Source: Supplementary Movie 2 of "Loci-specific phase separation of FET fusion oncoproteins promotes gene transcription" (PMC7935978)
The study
The authors use DNA Curtains, in which single Lambda DNA molecules are tethered by one end to a lipid bilayer in a flow cell, stretched by buffer flow and imaged by TIRF microscopy, to study how purified FET fusion proteins behave on DNA. FUS-Gal4 is a model fusion: the FUS low complexity domain joined to the Gal4 DNA-binding domain. No cells are present.

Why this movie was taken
It is a two-colour test of FUS-Gal4 on Lambda DNA carrying 11 Gal4 binding sites. Three solutions are flowed in turn: 140 nM unlabelled plus 10 nM GFP-tagged FUS-Gal4 (0.4 ml/min, 6 min); 50 nM mCherry-tagged FUS-Gal4 (0.4 ml/min, 6 min); then buffer with 0.5 nM YOYO1, a DNA dye. Green is GFP and, in the last step, also YOYO1; magenta is mCherry. The file is one very small, narrow panel (18 by 52 pixels), probably a crop around one DNA molecule. No clock or scale bar is visible in the two frames seen; flow direction and frame interval are not stated.

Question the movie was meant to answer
Where, if anywhere, do the green and magenta signals appear, how do their positions compare, and how does each signal change as the solutions are exchanged?

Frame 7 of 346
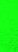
The system is Lambda DNA, about 48.5 kb per molecule, tethered by one end to a fluid lipid bilayer and held extended by flow, with purified FUS-Gal4 passing over it; whether this small field holds one molecule or a few cannot be seen yet. Each half of the fusion has its own job. The Gal4 domain is known to bind its sites as a dimer, so the 11-site array should hold up to about 22 molecules. The FUS domain is disordered and tyrosine-rich, and makes weak, multivalent contacts with other FUS domains. Site-bound protein could therefore recruit further protein that touches no DNA. Adding GFP-tagged and then mCherry-tagged protein tests this: mCherry arriving where GFP persists would suggest recruitment or exchange. Vacant sites could also capture it, but the isolated Gal4 domain half-fills its site below 1 nM [PMC3950707], so 150 nM active protein should leave few.

At this moment GFP-tagged FUS-Gal4 appears to fill the observed volume, which fits the first injection, in which only about one molecule in fifteen carries GFP. The GFP signal is nearly uniform and close to display saturation, with no distinct focus or DNA-shaped line and no evident mCherry. Much of it is probably free protein in the evanescent field, and this glare could hide molecules already on the array, so binding cannot yet be judged. The faint mottling at one end is not evidence of assembly.

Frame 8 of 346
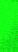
GFP-tagged FUS-Gal4 still floods the observed volume, and no binding to the Lambda DNA can be resolved. The GFP signal has become slightly lower and patchier on one side and toward the end that was already mottled, while the rest stays near display saturation. This may be the first thinning of free protein as the injected solution begins to be replaced, but one frame's change this small could equally be noise or compression. If free protein is clearing, unbound molecules should leave with the flow, whereas protein held on the Gal4 array, or to it through FUS-FUS contacts, should remain as a localized signal. No such focus stands out yet. Two faint off-hue specks at the margin are too weak to be counted as mCherry-FUS-Gal4 arriving, so recruitment remains untested.

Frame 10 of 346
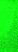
Free GFP-tagged FUS-Gal4 is probably still passing over the DNA without steady washout. The GFP signal fell along one side and toward one end, then recovered only in part by the next frame, so the earlier suggestion that free protein was beginning to clear is neither confirmed nor excluded. Washout should lower the signal progressively, and DNA binding should build a signal that stays in place, but the bright and dark patches here change position from frame to frame. The display is at its ceiling over much of the field, so a modest fall in free protein there would not show. At 10 nM, a diffraction-limited spot in the evanescent field should hold well under one tagged molecule on average. Fluctuating numbers of passing molecules may therefore add to the patchiness, though camera noise, compression or a brief focus shift could also explain it.

The opposite side stays near saturation. That could reflect uneven illumination or a bound population, and clipping prevents a choice between them. The two off-hue specks have gone, so they give no evidence of mCherry-FUS-Gal4 arriving.

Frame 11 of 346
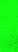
Free GFP-tagged FUS-Gal4 probably still fills the evanescent field, with no sign that washout or the mCherry step has begun. The GFP signal has returned to near saturation along the side that had dimmed, leaving weak mottling mainly toward one end, and no DNA-shaped line or lasting focus stands out.

The earlier suggestion that passing molecules cause the patchiness now looks less likely for the broad changes: independent molecules should make neighbouring spots flicker separately, whereas here a whole side brightened together. A small shift in focus or illumination, or compression, fits better. The loss of the side-to-side difference also weakens the idea of a bound population confined to the brighter side, although saturation could hide one. Molecules on the Gal4 array should become distinguishable only when the free protein clears, so neither site binding nor FUS-FUS recruitment can be judged yet.

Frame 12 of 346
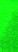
Free GFP-tagged FUS-Gal4 most likely still bathes the DNA, and neither a bound focus nor mCherry-FUS-Gal4 can be made out. The GFP signal has dropped again along the side and end that dimmed before, more widely than in the last frame, while the opposite side stays near saturation. Because this region has already dimmed and recovered, one more drop does not establish washout.

Free protein is also unlikely to hold such a side-to-side difference. If the panel spans roughly one stretched Lambda DNA, its width is only a few micrometres, which a protein this size should cross by diffusion within about a second. Uneven or drifting illumination, or focus, fits better. The brighter region is too broad to suggest protein on a single DNA.

The return of this difference corrects my last note: its disappearance may simply have been clipping, so it was not good evidence against a bound population.

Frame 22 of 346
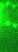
Free GFP-tagged FUS-Gal4 is now probably being washed out, exposing protein held on DNA. The GFP signal rose and fell until about three frames ago, then dropped sharply and kept dropping, well beyond the earlier flicker and most deeply in the half that kept dimming. Compact GFP foci now stand out in the other half: two side by side near mid-length and two fainter ones near the end, each of these roughly in line with one of the mid-length foci along the long axis. Dimmer illumination alone would not create this contrast.

Site-bound protein should form one focus per DNA, since an 11-site array is probably shorter than the optical resolution. Two foci in two separate lines therefore suggest two DNAs lying side by side, each loaded at a similar distance along its length. Nonspecific binding to Lambda DNA or the surface is not excluded. The focus farther from the brighter side has been visible for about three frames and now slides a short way along the long axis without leaving its line. Protein on a fluctuating DNA would do this, though a loosely drifting cluster could too.

The brighter side has narrowed and ends partway along, making retained protein more plausible than my earlier illumination-or-focus reading allowed. No clear mCherry is visible, so recruitment remains untested.

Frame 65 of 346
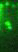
FUS-Gal4 foci on two neighbouring DNAs have probably joined. Between frames 26 and 27 the focus farther from the brighter edge leaves its own line, comes to lie against its neighbour and never goes back, while the small end spot in its old line stays put. Flow alone should keep side-by-side DNAs parallel, so a lasting sideways shift suggests FUS-FUS contacts hold the two together; tangled DNA is the alternative. Another movie of this study shows two stained DNAs carrying FUS-Gal4 becoming joined in the same way.

Free GFP-tagged protein washes out with one interruption. The glow climbs over about five frames to fill the field at frames 32–33, then collapses and levels off low. Returning protein or a change in illumination or focus could cause this. The joined focus is there afterwards, so its dissociation must be much slower than the washout.

Twice, at frames 36 and 52, both lobes of the focus jump together about a third of the way toward the small end spots and are back by the next frame, while those spots barely move. DNA recoiling toward its tethers as flow briefly weakens would do this, putting the tethers at that end. Occupancy of the Gal4 arrays is still inferred, and slightly paler edges are too faint to establish mCherry-FUS-Gal4 recruitment.

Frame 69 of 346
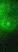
FUS-Gal4 probably remains held on the DNA, and the dim mid-length focus at the end of this interval is weak evidence of release. GFP signal floods the observed volume for a single frame, then falls back at once, and the focus reappears bright in nearly the same place for two frames, its two lobes now closer together. Protein bound loosely enough to exchange with a passing pulse should not be expected to return so exactly, although a pulse of free GFP-tagged protein is itself less likely than a disturbance of focus or illumination.

In the latest frame the mid-length focus shrinks to a faint spot while the foci near the presumed tether blur away and haze spreads around them. Dissociation would not be expected to strike separate foci together, so defocus is the likelier cause; later recovery would confirm it. The remaining spot has not moved toward the tether, which argues against another recoil. No clear mCherry signal appears, so recruitment is still untested.

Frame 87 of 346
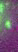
The mCherry step has begun: mCherry-tagged FUS-Gal4 is entering and probably filling the evanescent field, while GFP-tagged protein stays in place. The mCherry signal starts to rise about two frames into the interval, at the same time and rate near the tethers and beyond the mid-length focus, without outlining DNA, as incoming free protein should. It is merely easier to see in the half beyond the focus, where GFP glare is weaker.

The focus returns bright in nearly the same position after the earlier blur, then blurs twice more (frames 72–73 and 75–76) and each time recovers, soon as one compact spot, while a second focus sharpens near the presumed tether. These recoveries support defocus rather than dissociation. With 50 nM competitor arriving, fast exchange should lower the GFP focus; it shows no obvious loss, although clipping could hide a partial one.

The mid-length focus becomes paler while mCherry is still weak around it, an early hint that mCherry-FUS-Gal4 is joining it through FUS-FUS contacts or vacant Gal4 sites. Overlap with free mCherry and colour compression could produce the same paleness, so the washout must show whether any mCherry is retained there.

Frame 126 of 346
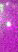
MCherry-tagged FUS-Gal4 is now probably accumulating where GFP-tagged protein already sits, which strengthens the earlier hint. Free mCherry rises quickly across the field, then more slowly, as the second solution fills the channel. The mid-length GFP focus turns almost white without moving, and its mCherry component is stronger than the surrounding glare, even early on when a pinkish lobe appears at its far edge. Overlap with free protein alone should not add that local excess.

GFP persists there, so wholesale replacement is unlikely: random exchange would remove GFP-tagged and unlabelled molecules in the same proportion. FUS-FUS recruitment is the likelier route. The isolated Gal4 domain half-fills its site below 1 nM and mostly stays on for more than half an hour [PMC3950707], so the first 150 nM injection should have left few vacant sites, if the fusion binds as well as the isolated domain.

Near the presumed tether, the edge GFP patch pales mostly because mCherry now overlaps it, since its GFP falls only slightly, and a small mCherry-rich spot sharpens beside it. Protein held there could therefore also capture mCherry. Washout must test retention.

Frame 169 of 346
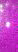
MCherry-tagged FUS-Gal4 has probably reached a near-steady level around the DNA, and the mixed assembly persists. Free mCherry brightens slightly and then levels off, as expected once the second solution fills the channel. The mid-length focus keeps strong GFP and mCherry signals near its earlier position. Its GFP signal above the surroundings does not fall, and its GFP peak is now below the display limit, so the GFP-tagged molecules are not being rapidly displaced.

The focus repeatedly stretches along the DNA axis, often with a pinker end away from the presumed tether. DNA fluctuation, two nearby assemblies or mCherry-tagged protein joining beside the first population could cause this; its inconstant shape does not establish growth. Its slight overall pinkening follows the slow fall of the GFP glow around it rather than loss of GFP from the focus, while clipping hides further mCherry gain.

Near the presumed tether, the edge patch persists but shifts from GFP-rich toward mixed signal, and a faint mCherry spot recurs nearby. Protein there may capture mCherry too, though overlap with free protein would look similar, so co-localization alone does not prove recruitment at Gal4 sites. Retention through washout remains the test.

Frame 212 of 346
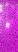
The mixed FUS-Gal4 assembly probably stays near a balance of binding and release, or simply holds what it has, while mCherry-tagged protein is still supplied. Free mCherry remains high with no sustained fall, so washout has not begun. The mid-length focus holds its position and does not visibly grow, which argues against open-ended build-up. Clipping of mCherry and the diffraction limit could still hide added molecules.

The focus and the edge patch near the presumed tether both look slightly more mCherry-rich, but much of this follows the dimming GFP glow around them. Above that glow the focus keeps about the same GFP signal, so there is no sign that mCherry-tagged molecules are displacing GFP-tagged ones; slow, limited exchange or bleaching could still be hidden.

An mCherry-rich flank recurs just beyond the focus, on the side away from the presumed tether. mCherry-FUS-Gal4 may be gathering beside the first population or on adjacent DNA. A small offset between the two channels could look the same, and its changing shape favours neither. Retention after the free protein leaves remains the key test.

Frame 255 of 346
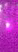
The mCherry-tagged FUS-Gal4 in the mid-length focus is now better placed on the DNA itself. Midway through the interval, the focus moves a short way toward the presumed tether and is back by the next view, while the spot near the tether and the edge patch barely move. GFP and mCherry signals make this excursion together, as they should if both proteins ride on one DNA that briefly recoils or fluctuates. Chance overlap with surface-stuck or free mCherry would have separated them. The shared movement still cannot distinguish FUS-FUS recruitment from filling of vacant Gal4 sites.

After the return, mCherry excess beside the focus looks broader, especially away from the tether. Its changing shape makes a fixed channel offset less likely, but diffraction tails of a bright mCherry focus or colour compression could explain it without a growing assembly.

Free mCherry is lower in the latest frame, most clearly toward both ends, while the focus stays bright. This may be the start of washout, but one dip does not establish it.

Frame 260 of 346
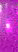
The mixed FUS-Gal4 assembly is riding on DNA that recoils and re-stretches as the pull of flow changes. The mid-length focus jumps toward the presumed tether, returns, jumps again and returns, each within one frame, shortening its distance from the spot near the tether by nearly a third. That spot and the edge patch barely move, so stage drift cannot explain it. The mCherry-rich flank leaves and returns with the focus, which supports mCherry-tagged FUS-Gal4 being held on this DNA rather than stuck to the surface beneath it. In each recoil the mCherry and GFP centres nearly coincide along the DNA, and they separate again on re-stretching. A fixed channel offset would not do that, so the flank is probably protein a little farther along the DNA.

Free mCherry dims during both recoils and partly recovers, but stays below its earlier plateau throughout, so the fall seen in the last interval was probably the first of the washout. A flow disturbance at the solution change could link it to the recoils, though that is a guess. GFP and mCherry survive both cycles without obvious loss, so the assembly tolerates changing tension. Whether FUS-FUS contacts or vacant Gal4 sites hold the mCherry remains open.

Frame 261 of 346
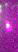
Free mCherry-tagged FUS-Gal4 is clearing further from around the DNA, while the mixed assembly keeps its protein. The mCherry haze, already below its plateau, falls across the whole field in one step, yet the mid-length focus stays put and remains bright in both channels. The DNA is therefore still extended, and this dimming, unlike the last two, comes without a recoil, so recoil and dimming need not share the cause I suggested. Defocus is unlikely because the focus and the spot near the tether look as sharp or sharper. The haze has been jumping up and down between frames, so this one step may partly reverse.

The mCherry-rich flank beyond the focus stays bright as the haze drops, and a weaker one shows on the tether side. This is an early sign that some mCherry is retained rather than merely passing, though clipping could hide partial loss. No DNA-shaped line appears, so YOYO1 staining is not yet evident.

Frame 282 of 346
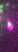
Free mCherry-tagged FUS-Gal4 is now washing out, while the mid-length assembly retains both mCherry and GFP. The haze falls a little more, rebounds for a few frames, then falls steadily and slows near a low level. The focus stays bright throughout, so mCherry there dissociates much more slowly than free protein leaves, and overlap with passing protein cannot explain it. Clipping could still hide partial loss. At the start of the interval the DNA recoils once more: GFP and mCherry jump together toward the tether for one frame and return, so both are still on DNA.

The mCherry-rich flank away from the tether also survives, now more steadily one-sided and also displaced toward the line that held the second focus before the two joined. It could be the second DNA's assembly or protein gathered beside the first population; a fixed channel offset is less likely, because in the recoil the GFP and mCherry centres nearly coincide along the DNA. Retention alone still does not separate FUS-FUS recruitment from filling of vacant Gal4 sites.

The edge patch near the tether turns back toward GFP-rich because its mCherry falls while its GFP barely changes. Much of the mCherry there was therefore free or weakly held protein, though some remains above the surroundings. No extended DNA line is evident.

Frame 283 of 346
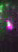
The mid-length assembly keeps its mCherry-tagged FUS-Gal4 while the mCherry background drops abruptly. The background falls by about half across the whole field in a single step, after its decline had nearly flattened. Free protein cannot easily leave that suddenly and evenly, so a change in mCherry illumination, detection or display is the likelier cause, with genuine washout already nearly complete. The focus and its mCherry-rich flank away from the tether stay bright and in place, although clipping could hide some loss.

The edge patch and the tether-facing part of the focus look more GFP-rich, but the GFP signal itself does not rise; they change because the mCherry laid over them has dropped. YOYO1 staining is therefore not yet evident, and no DNA line shows where the assembly sits along the Lambda molecule.

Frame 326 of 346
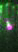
YOYO1 has probably now reached the DNA, while the mixed FUS-Gal4 assembly still holds its mCherry. Free mCherry fades slowly to almost nothing, yet the mid-length focus keeps strong GFP and mCherry signals in nearly the same place. Its protein therefore dissociates far more slowly than washout, though clipping could hide modest mCherry loss.

Once, at frame 288, the whole assembly jumps toward the tether and is back in the next frame. During that recoil the mCherry-rich flank folds back over the GFP focus, and on re-stretching it separates again. A fixed channel offset should not disappear in this way, so the flank is probably protein sitting a little farther along the DNA.

GFP-channel signal stays low for most of the interval, then climbs steadily from about frame 319. The rise is clear between the tether end and the focus, as faint streaks along the flow axis below the small tether-end spots. Several dye-bound DNAs lying side by side would look like this, making it likelier that those spots sit near tethers.

The mCherry-rich flank also pales, as stained DNA beneath it could cause. Beyond the focus only a weak, even glow appears, so the DNA's free end, and the assembly's place along it, remain unclear.

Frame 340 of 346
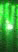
YOYO1 is now staining the DNA itself, showing that FUS-Gal4 has probably joined two neighbouring flow-stretched Lambda molecules. GFP-channel signal climbs steadily, and faint streaks become at least four parallel lines, two of them at the panel edges, starting at or near the tether-end spots as tethered DNAs should. The two inner lines start apart but lean toward each other: their gap more than halves before they meet at the focus. Flow should straighten independent DNAs into parallel lines, so something holds these two together at the assembly. This fits the sideways joining of the two GFP foci early in the movie. FUS-FUS contacts are the likely link, and another movie of the study shows the same V shape; tangled DNA is less likely but not excluded.

The mCherry-rich focus turns white in place mainly because YOYO1 adds to the GFP channel, not because GFP-FUS-Gal4 binds again. Its mCherry peak falls only slightly, so most mCherry probably remains, although dye bleed-through and clipping obscure its amount.

Beyond the focus staining is weaker, with a short tail, so the assembly lies in the far part of the visible DNA. The edge lines fade at a similar level, perhaps where the loosely stretched free ends fluctuate. How the mCherry was captured is still inferred.

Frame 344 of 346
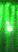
The mixed FUS-Gal4 assembly is riding on tethered Lambda DNA, and the stained DNA now shows this directly. Twice the main focus jumps toward the tether and is back by the next frame, cutting its distance from the tether by roughly a quarter, then by over a third. The YOYO1 lines shorten and blur with it, and no bright remnant stays behind, as expected when the pull of flow briefly weakens. Protein stuck to the surface would have stayed put.

The weak glow beyond the focus nearly vanishes in each recoil and returns afterwards, so much of it was probably fluctuating DNA near the free ends. The assembly therefore lies short of the end of its DNA.

The focus stays white, even pinkish at the deepest recoil, so some mCherry remains. It returns slightly farther from the tether, perhaps because YOYO1 intercalation lengthens DNA, though a tension change is equally possible. Neighbouring DNAs recoil together, so the lobes' shared movement cannot show whether one molecule carries both.

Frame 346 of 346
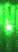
The DNA is still held out by flow as the movie ends, with the mixed FUS-Gal4 assembly in its far part. YOYO1 fills in between the inner lines, probably because more dye is binding and clipping blurs neighbouring DNAs together. The main focus edges slightly toward the tether while the smaller lobe smears along the flow axis. Both are small enough to be ordinary DNA fluctuation, so my suggestion that YOYO1 had lengthened the DNA is weakened.

The focus keeps a faintly pink core, so some mCherry probably remains, though YOYO1 prevents a measure of how much.

Across the movie, GFP-tagged protein forms foci on two neighbouring DNAs, these join into one that outlasts washout, and mCherry-tagged protein then gathers there and also survives washout, without obvious GFP displacement or open-ended growth. Slow loss of GFP does not by itself need FUS, because the Gal4 domain alone stays on its site for more than half an hour [PMC3950707]. The same tight binding leaves few vacant sites for mCherry and makes exchange slow, so recruitment through FUS-FUS contacts fits best. The joining of two DNAs also fits such contacts. Gal4 domain alone, lacking FUS, would be the needed control.

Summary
FUS-Gal4 has a Gal4 domain that binds specific DNA sites and a disordered FUS domain that makes weak contacts with other FUS domains. Here it is tested on flow-stretched Lambda DNA. No clock is shown, so times are frame numbers; if the mCherry supply lasted its stated 6 min, one frame is about 2 s. Free GFP-tagged protein fills the field early (frame 7). As it clears (about frames 20–65, with a brief return of glare at 32–33), a focus appears on each of two neighbouring DNAs, and at frames 26–27 the two join. mCherry-tagged protein enters from about frame 71 and nears a plateau by 150, while the joined focus gains mCherry and keeps GFP. Free mCherry leaves from about frame 253 and is almost gone by 318, but the focus retains both. YOYO1 then reveals several DNAs (frames 319–346), two of which bend together at the focus. The focus repeatedly recoils toward the tethers and returns (frames 36, 52, 233, 257–262, 288), finally together with stained DNA (frames 341 and 343), so it rides on tethered DNA. With no obvious open-ended growth, this suggests a stable, limited assembly, though clipping could hide gradual change in mCherry.

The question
GFP and mCherry both concentrate at the mid-length focus. GFP appears there first and outlasts washout (frames 20–65). mCherry then joins it, with an excess just beyond it away from the tether, and also survives washout (frames 87–126, 282–318). Above its surroundings, GFP shows no clear decline through the mCherry step and washout. Weaker signals lie near the tether, and the patch there keeps little mCherry. At the end, YOYO1 raises the GFP channel along the DNA and whitens the focus (frames 319–346). The movie answers where and when clearly. The sudden fall in mCherry background at frame 283 is probably an imaging change, not biology. The mechanism is answered only partly: the Gal4 domain binds its site below 1 nM and stays for more than half an hour [PMC3950707], so few sites should be vacant and exchange should be slow. FUS-FUS recruitment therefore fits best, but a Gal4-only control is needed.

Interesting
First, two GFP foci on separate DNAs join within one frame and stay together (frames 26–27), and the stained DNAs later converge on the focus (frames 330–340). FUS contacts probably bridge the two molecules, as in Supplementary Movie 3. Moderate to high confidence that they are joined, lower that FUS contacts do it, since tangling is possible. Test with FUS tyrosine mutants, widely spaced tethers, or by cutting one DNA.

Second, mCherry exceeds GFP on the far side of the focus (frame 282). The excess folds back over the GFP focus in a recoil and separates again (frames 287–289), so a fixed channel offset is unlikely. It may be the second DNA's assembly or later protein gathering beside the first. Low to moderate confidence at this resolution. Test with two-colour beads and swapped tags.

Third, the assembly recoils and re-stretches at least nine times without obvious protein loss. It probably tolerates changing tension. Moderate confidence for brief recoils; mCherry clipping limits measurement. Test with programmed flow stops and unsaturated intensities, comparing Gal4 domain alone.

